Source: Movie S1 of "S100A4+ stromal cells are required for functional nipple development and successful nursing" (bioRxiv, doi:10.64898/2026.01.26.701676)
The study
The authors use mice in which cells expressing S100a4-Cre are killed by diphtheria toxin fragment A (S100a4-Cre;DTA), compare them with DTA control mice that lack Cre, and examine the mammary gland and nipple during development and lactation.

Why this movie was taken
It is the control recording of an ex vivo oxytocin stimulation assay. A piece of thoracic mammary gland, about 5 × 5 mm, from a DTA mouse on lactation day 1 lies in PBS in an imaging dish. One confocal plane is imaged with a 561 nm laser and a 25x objective, shown as a single greyscale panel. The fluorophore is not named for this assay; it is probably membrane Tomato, which outlines cells, but this is unsure. Frames are 1.88 s apart. After about 10 frames without stimulation, oxytocin is pipetted onto the tissue (final 75 nM) and imaging continues without interruption. The frames carry no clock, scale bar or label; the file has 258 frames.

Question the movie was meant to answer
How, if at all, do the alveoli of control lactating tissue respond after oxytocin is added, and when and where?

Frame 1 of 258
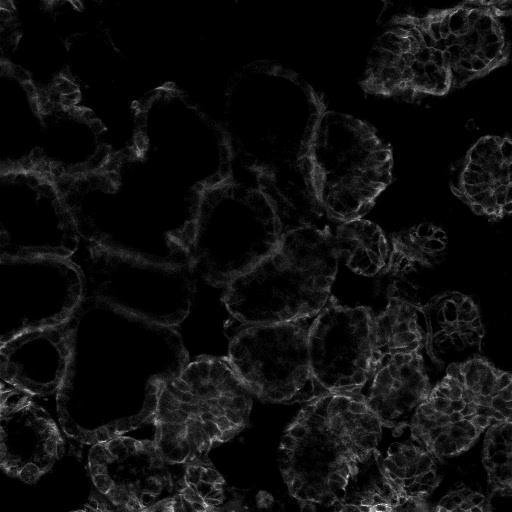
This is lactating mammary tissue one day after birth, when alveoli make milk and store it until it is ejected. Each alveolus is a hollow sac of secretory luminal cells around a milk-filled lumen, wrapped on its basal side by a net of branched myoepithelial cells. In the animal, suckling releases oxytocin from the pituitary. Its receptor on myoepithelial cells raises calcium, actomyosin shortens the net, and the alveolus squeezes milk into the ducts. Here oxytocin is pipetted directly onto the tissue, bypassing nerves and blood flow, to test whether the alveoli themselves can contract. Without Cre, this control should have its S100a4-lineage cells intact.

The alveoli are in mixed states, so this frame should not be taken as the resting baseline just because it comes first in the file. On one side, thin stretched walls enclose large dark lumens, most likely distended by unlabelled milk. On the other, rounded or scalloped sacs have profiles crowded with cell outlines and little or no lumen, as squeezed alveoli would look, although a plane grazing the epithelium looks similar. The label is already very dim, as after prolonged bleaching. The tissue may therefore already be stimulated. Myoepithelial cells cannot be told apart by this signal, so their action must be read from alveolar shape.

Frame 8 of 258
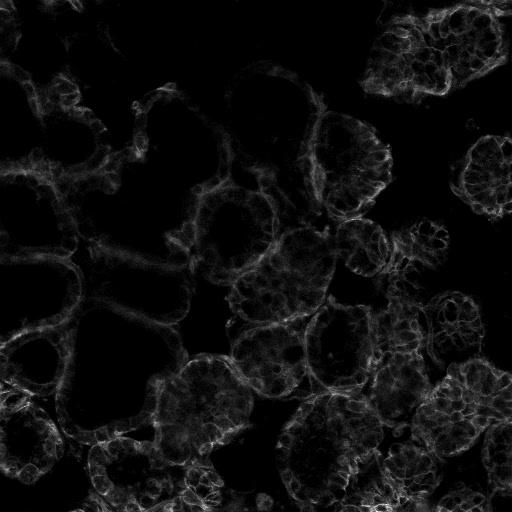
Neighbouring alveoli change in opposite directions within about 13 s, which looks like active squeezing and release, not rest. In the central cluster, two adjoining sacs gain cell outlines and small round dark spaces across their profiles and narrow slightly, so they are probably contracting. Beside them, the rectangular sac opens its lumen further, the large round sac below it loosens and broadens slightly, and the crumpled bell-shaped sac on the other side loses some of its internal cell outlines.

The tissue as a whole hardly moves during this time, so drift cannot make some sacs fill while their neighbours empty of cell outlines. A small depth shift could still exaggerate each change. Myoepithelial nets on different sacs are therefore probably at different phases of a contraction cycle: some shorten and crowd the luminal cells inward while others let the sac recoil. The distended sacs across the cluster keep their thin walls and wide lumens and take no visible part. With so much activity, these frames do not look like an unstimulated baseline.

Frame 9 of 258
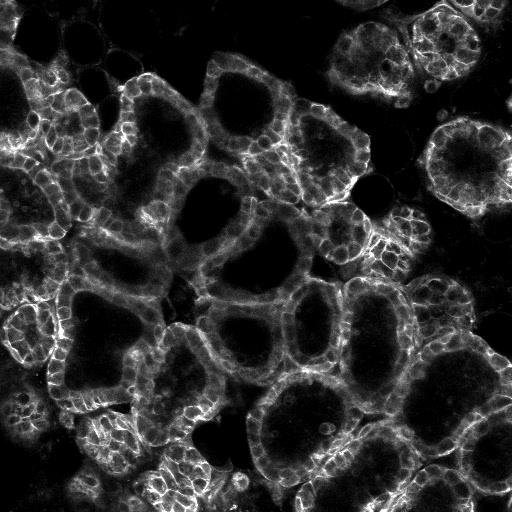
The alveoli are at rest here, and this is most likely the true start of the recording. Within one frame step the label brightens about threefold, the tissue lies in a different position, and the sacs that were crowded with cells have wide, open lumens. Bleached label cannot recover in 1.9 s, and half a cluster of alveoli could hardly relax together that fast. Frames 1–8 therefore probably come from a later, stimulated time and were placed at the front of the file. This frame starts the real baseline, and oxytocin should follow about 10 frames from here, near frame 19.

The resting secretory epithelium is clear: a single layer of mostly cuboidal cells around each lumen, with smooth, rounded outer borders pressed against the neighbours. Where the plane grazes an alveolus, the round dark spaces inside its profile are probably cell bodies. Large, thinly outlined round spaces between alveoli are probably adipocytes.

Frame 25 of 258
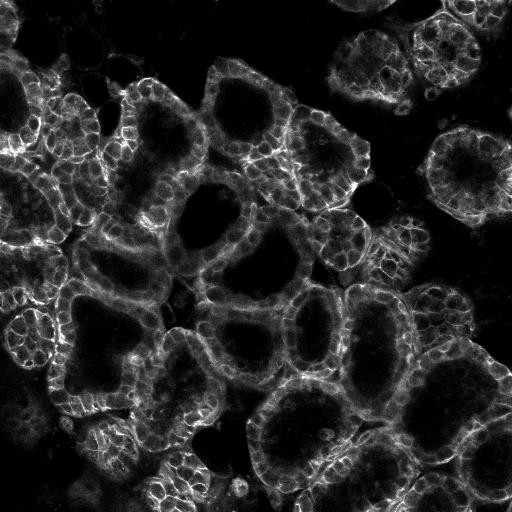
The alveoli show no contraction, only about 11 s after the probable oxytocin addition near frame 19. The large sacs keep their open lumens and outer widths, and the separate alveolus beyond the cluster moves along with the tissue without shrinking. The tissue lies nearly still until about frame 13 and then begins to slide smoothly in one direction, somewhat more on the side of the separate alveoli. Liquid being pipetted into the dish could have started this slide, although nothing in the frames marks the addition.

A small alveolus beside an adipocyte loses its narrow lumen as cells fill its profile by about frames 17–25, but its outer border stays about the same size. The optical plane has therefore probably moved toward its cap, as it has in the small sacs that fade at the edge.

Oxytocin is probably still mixing and diffusing into the tissue, or has not yet raised myoepithelial calcium enough to shorten the net. This delay does not yet mean the gland is unresponsive.

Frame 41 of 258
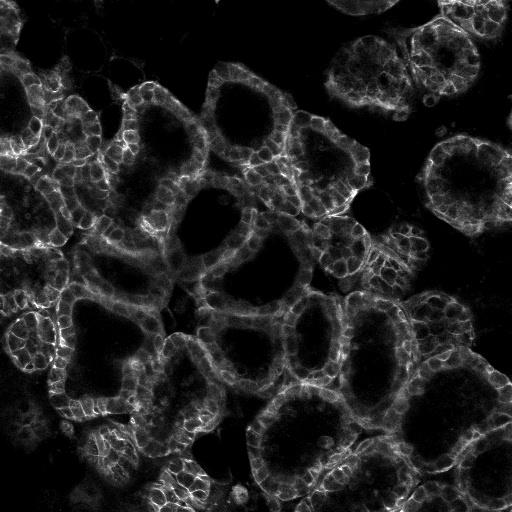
The alveoli still hold their milk without visibly contracting, about 40 s after the probable oxytocin addition. The large sacs keep the same outer widths, open lumens and wall thickness. The separate alveolus beyond the adipocyte also keeps its diameter; its slightly clearer lumen, like that of a small sac farther out, is probably a section nearer its middle. The tissue continues its slow, smooth drift, still greater on the side of the separate alveoli, with no sudden pull to mark the start of a contraction.

Next to the small alveolus beside the adipocyte, thin parallel strands cross the grazed surface of the neighbouring sacs. They could be myoepithelial processes or stromal cells, so the earlier statement that myoepithelial cells cannot be recognised may be too strict. They do not visibly shorten.

Oxytocin may not yet have reached the myoepithelial receptors at an effective dose, or the cells may be generating too little tension to overcome the milk-filled lumens. These frames cannot separate the two.

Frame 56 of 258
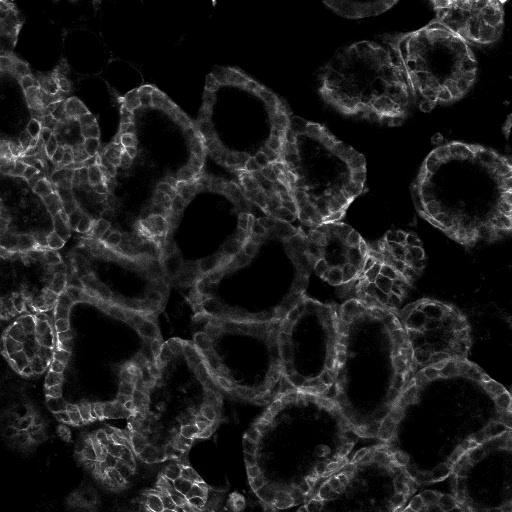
The alveoli still retain their milk and do not measurably contract, a little over a minute after the probable oxytocin addition. The large sacs keep their outer widths, wall thickness and open lumens. A small round body inside one lumen moves only with the surrounding wall, so there is no sign of milk flowing out there.

The small alveolus beside the adipocyte regains a narrow central lumen at nearly the same diameter, supporting the earlier view that its lumen was lost to sectioning, not squeezing. The separate alveolus also shows a clearer lumen without shrinking. On the neighbouring sac, the parallel strands become less distinct as epithelial outlines emerge. They therefore probably lie on its basal surface, where myoepithelial processes belong, though stromal cells could too.

The smooth drift continues, still without a sudden pull. Slow hormone penetration remains plausible, but weak myoepithelial force is not excluded.

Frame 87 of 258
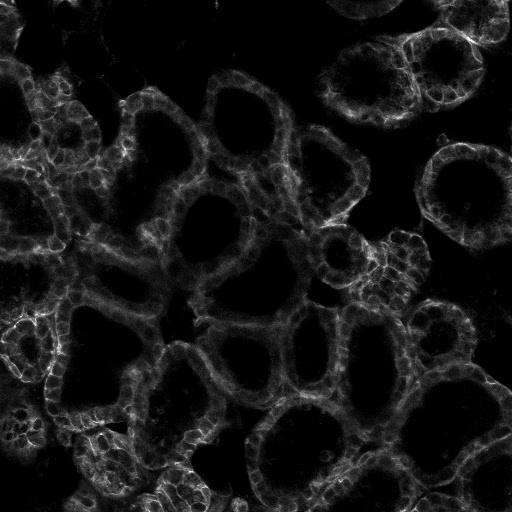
The alveoli still have not contracted about two minutes after the probable oxytocin addition. The large sacs keep their outer borders, and the small body inside one lumen stays beside the same stretch of wall, so milk is not visibly being expelled.

Many lumens look wider instead, the opposite of squeezing. The small alveolus beside the adipocyte widens its cavity, two others that were filled with cell outlines gain central spaces, and even large sacs gain roughly a tenth to a half in lumen profile while some walls look slightly thinner. Because separate alveoli change together and gradually, the optical plane is probably moving nearer their middles as the tissue settles. Secretion would hardly fill them this fast. This shift could mask a very slight contraction, but not a strong squeeze.

Two minutes is still short for a hormone that must mix through the dish and diffuse between alveoli, so late arrival remains plausible. Myoepithelial tension still too low to overcome the full lumens is the alternative.

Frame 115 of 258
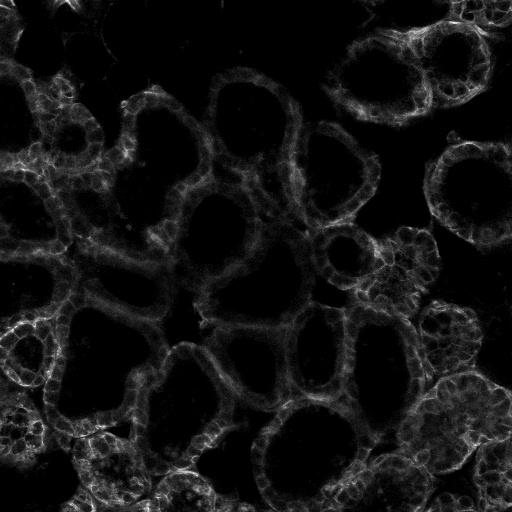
Contraction begins at one margin of the cluster, about 2.2 minutes after the probable oxytocin addition. The first responder is a sac at the outermost edge of the imaged tissue: its open lumen starts to fill with epithelium at frame 88 and is nearly gone by 92, and a gap opens between it and its neighbours over the next few frames. The large sac next to it keeps its wide lumen until about frame 104, narrows by 106 and is nearly filled by 110. Its lower borders draw inward and its outline becomes scalloped by bulging cells. The small alveolus above fills at about frames 110–115, though its border shrinks little, and by 115 a third neighbour below is starting to fill.

A shifted plane may add to this infilling, but drift explains poorly such abrupt, sac-by-sac changes with inward border movement. Myoepithelial cells have probably shortened their net, crowding and folding the luminal layer; the scallops may mark cells bulging between tightened processes. Milk outflow itself is not visible.

Most central and distant sacs stay open, so the response is regional. Uneven hormone arrival and local differences in sensitivity could both explain this.

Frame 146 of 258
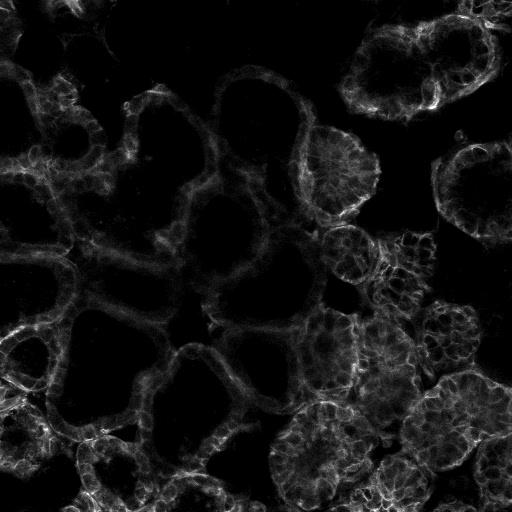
Contraction now spreads alveolus by alveolus, about 3 to 4 minutes after the probable oxytocin addition. The sac below the early responders finishes closing by frame 119, the long sac beside them loses its open lumen by about 126, the sac above the small alveolus fills over 128–139, that small alveolus over 138–144, and the oval and large round sacs close together at 143–147. Each takes about 10 to 20 s while adjacent sacs stay open, so drift of the whole tissue cannot explain it. The sequence skips the small alveolus before returning to it, which suggests each net has its own threshold or hormone arrival, but the oval and large round sacs may share a trigger.

The large marginal sac, an early responder, already relaxes: its centre clears from about frame 127 to 137 and refills from 140. A squeezed alveolus can therefore release and contract again.

Outer borders shrink little except in the large round sac. Contraction probably also shortens sacs in depth, bringing epithelium into the plane; radial cell outlines suggest luminal cells becoming taller. Milk flow remains unseen.

The separate pair also shifts, its shared wall buckling, and the lone alveolus nearby slowly narrows. Central sacs remain open, while two small sacs on the opposite side show wider lumens, through displaced milk or a changed section.

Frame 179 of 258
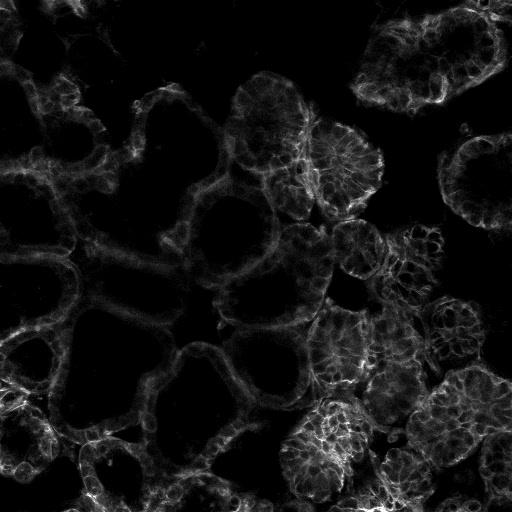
More alveoli now relax and contract again, while contraction recruits new sacs up to about 5 minutes after the probable oxytocin addition. The large round sac reopens a wide lumen by frames 163 to 168, then closes sharply over 173–178, its border drawn inward and its epithelium densely crumpled. The neighbouring rectangular sac reopens and refills almost in step with it, so these two may share a signal or pull on each other. The large marginal sac and the long sac both clear partly at about frame 164 and refill. In other studies, oxytocin acts on mammary myoepithelial cells through a calcium pathway [PMC8626846] and lactating organoids contract periodically [PMC7098375], so repeated calcium rises probably explain this. Local depth movement could exaggerate the cycles.

The dome-shaped sac above the cluster starts narrowing by frame 157 and fills by 168, its outer width clearly reduced: good evidence of squeezing. A small sac below it fills too. The adjacent central sac fills only on the side nearest responders, through partial contraction or an oblique cut. The separate pair crumples, one lumen narrowing, while sacs farther across the cluster stay open. Where the milk goes, forward or back between sacs, remains unseen.

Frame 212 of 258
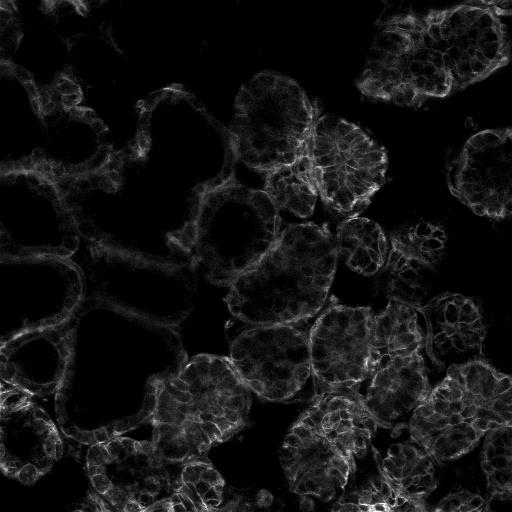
Contraction now crosses the central cluster toward the sacs that had held out, about 5.4 to 6 minutes after the probable oxytocin addition. The large bell-shaped sac keeps a wide lumen until frame 190, narrows abruptly by 195 and is hazily filled by 201, with its upper border flattened inward; after a slight loosening it squeezes more firmly by 212. The two small sacs beneath it crumple almost together with it. The round sac next door stays open until 201 and fills by 212, while the central sac that had filled on one side loses most of its remaining lumen. Sharing a wall with a contracting sac therefore does not trigger immediate closure; local hormone arrival or myoepithelial threshold probably sets each delay.

The dome-shaped sac partly reopens at 185–190 and refills by 195. The large round sac shows a smaller reopening at about 193, and the rectangular sac beside it loosens slightly at the same moment, so the pair stays in step. One separate alveolus pulls its wall inward gradually instead of snapping shut, and its paired neighbours fill further. Sacs on the far side stay distended.

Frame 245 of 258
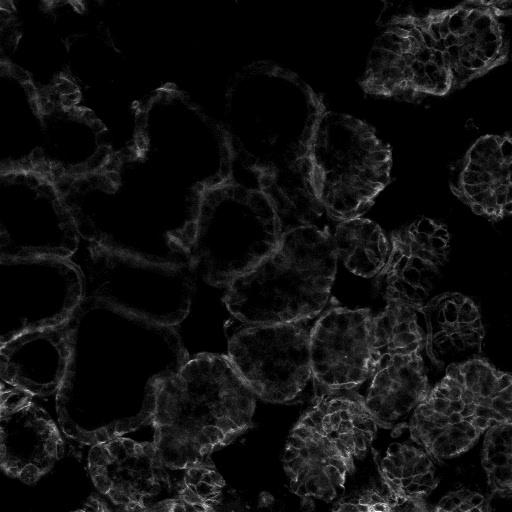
Contracted alveoli now cycle between relaxing and squeezing, about 6 to 7.1 minutes after the probable oxytocin addition. The rectangular sac and the large round sac below it reopen together by frames 223–226 and close together over 228–233: radial cell outlines converge on the rectangular sac's centre, and the round sac's epithelium crumples again. The bell-shaped sac, a late responder, partly reopens at 223, fills by 234 and loosens again by 245, so it cycles too. The small alveolus beside the adipocyte loosens toward frame 242 and then refills within a few seconds.

The dome-shaped sac relaxes longest. It reopens by 223–229, becomes broader than when contracted and stays open, while its side neighbour regains some lumen and the small sac below fades, possibly leaving the plane. Oxytocin was not washed out, so falling myoepithelial calcium or receptor desensitisation probably releases the net. Returning milk may refill the sacs, though none is seen moving.

One separate alveolus, narrowing gradually for minutes, is now filled with radially arranged cells. The distended far-side sacs still do not respond, so hormone access, local sensitivity or excessive filling may limit them.

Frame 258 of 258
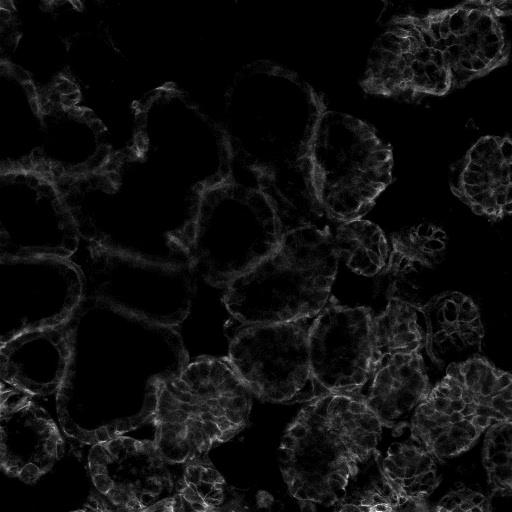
The alveoli are still cycling in the file's last frame, about 7.5 minutes after the probable oxytocin addition. This frame leads smoothly into frames 1–8, so those are probably the real final 15 s, in which the same changes continue. The bell-shaped sac squeezes again: its hazy interior fills with crumpled cell outlines within about 10 s by frame 254, and its outer border draws in slightly. Meanwhile the rectangular sac widens its lumen, and the large round sac below it loosens, its outline broadening. Opposite changes side by side rule out whole-tissue drift as the main cause.

The large round sac has closed at about frames 143, 173, 194 and 228, at intervals of roughly 40 to 65 s, probably because its myoepithelial cells repeat calcium rises while oxytocin remains. Each of its later closures took about 4 to 10 s and each opening about 13 to 28 s, as expected if actomyosin actively squeezes and the sac then recoils or refills passively.

A small lobed alveolus loses much of its profile, through contraction or leaving the plane. The dome-shaped sac stays partly open, and the distended far-side sacs never clearly contract. Control tissue therefore responds after a delay of a little over two minutes, repeatedly but regionally.

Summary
Lactating alveoli store milk inside a secretory epithelium wrapped by contractile myoepithelial cells, and oxytocin makes these cells shorten. The file is out of order: frame 258 leads smoothly into frame 1, with the same tissue position, dimness and half-finished contractions, whereas frame 9 jumps to bright, resting tissue. Frames 1–8 are therefore almost certainly the end of the recording, and time is counted from frame 9.

The alveoli stayed open, with slow drift and gently widening lumens, through frame 87 (2.4 min). A sac at the edge of the imaged field closed first, at frames 88–92 (2.5–2.6 min). The large sac beside it narrowed by 106 (3.0 min) and was nearly filled by 110. Neighbours followed one by one, reaching the dome-shaped sac at 157–168 (4.6–5.0 min) and the bell-shaped sac at 190–201 (5.7–6.0 min). Reopening began early, in the large marginal sac at 127–137, and sacs then closed and opened repeatedly until the end (8.1 min, in frame 8). Myoepithelial cells probably contracted repeatedly. Far-side sacs stayed distended.

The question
Partly answered. Control alveoli respond: lumens close and borders draw inward at frames 88–92 (first sac), 104–119 (its neighbours), 157–168 (dome-shaped sac) and 190–201 (bell-shaped sac). Opposite changes in neighbours at 249–258 and in frames 1–8 exclude drift as the main cause. The response is regional and repeated.

The delay is uncertain because the addition is not marked. If about 10 baseline frames begin at frame 9, the first closure comes about 2.2 min after oxytocin. The tissue starts to slide near frame 13; if that marks the pipetting, the delay is about 2.3 min. The quiet period through frame 87 is the best internal comparison, but without a vehicle control oxytocin's causal role is inferred. A single plane shows neither volume nor milk flow.

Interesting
1. Some sacs cycle in step and others do not. The rectangular and large round sacs close together at about frames 143, 173, 194 and 228, every 40–65 s (their lumen signals correlate at 0.95), while the bell-shaped sac keeps its own rhythm of about 35–45 s. This is slower than the roughly one contraction per 10 s reported for lactating organoids and, as cited there, for oxytocin-treated tissue [PMC7098375]. Some nets may share a calcium signal, or one sac may pull on the other. The cycling and pairing are fairly sure, their cause is not. Test: image a myoepithelial calcium reporter under uniform oxytocin perfusion, with gap junctions blocked or intact.

2. Far-side sacs end wider and thinner-walled without contracting. One lumen profile grows by about 80% between frames 25 and 101, almost all before any sac closes, and by about another third by 146; future responders also widen by about 20–40% or more up to frame 101. Plane shift or swelling probably explains the first part. Milk pushed back from squeezed sacs may add to the second, as the cut piece may lack a free outlet. Unsure. Test: three-dimensional imaging with tracer beads in the milk.

3. Squeezing takes two forms. Most sacs close in about 4–20 s and reopen, but the lone separate alveolus narrows gradually, losing about a fifth of its height between frames 101 and 258 without reopening. In both, luminal cells come to look tall and radial or crumpled (frames 179 and 245), against cuboidal at frame 25, so the epithelium may fold and lengthen, reversibly in cycling sacs. Moderately sure of the rearrangement, less of cell height. Test: segment membrane-labelled cells in fast volumes, with and without actomyosin inhibition.

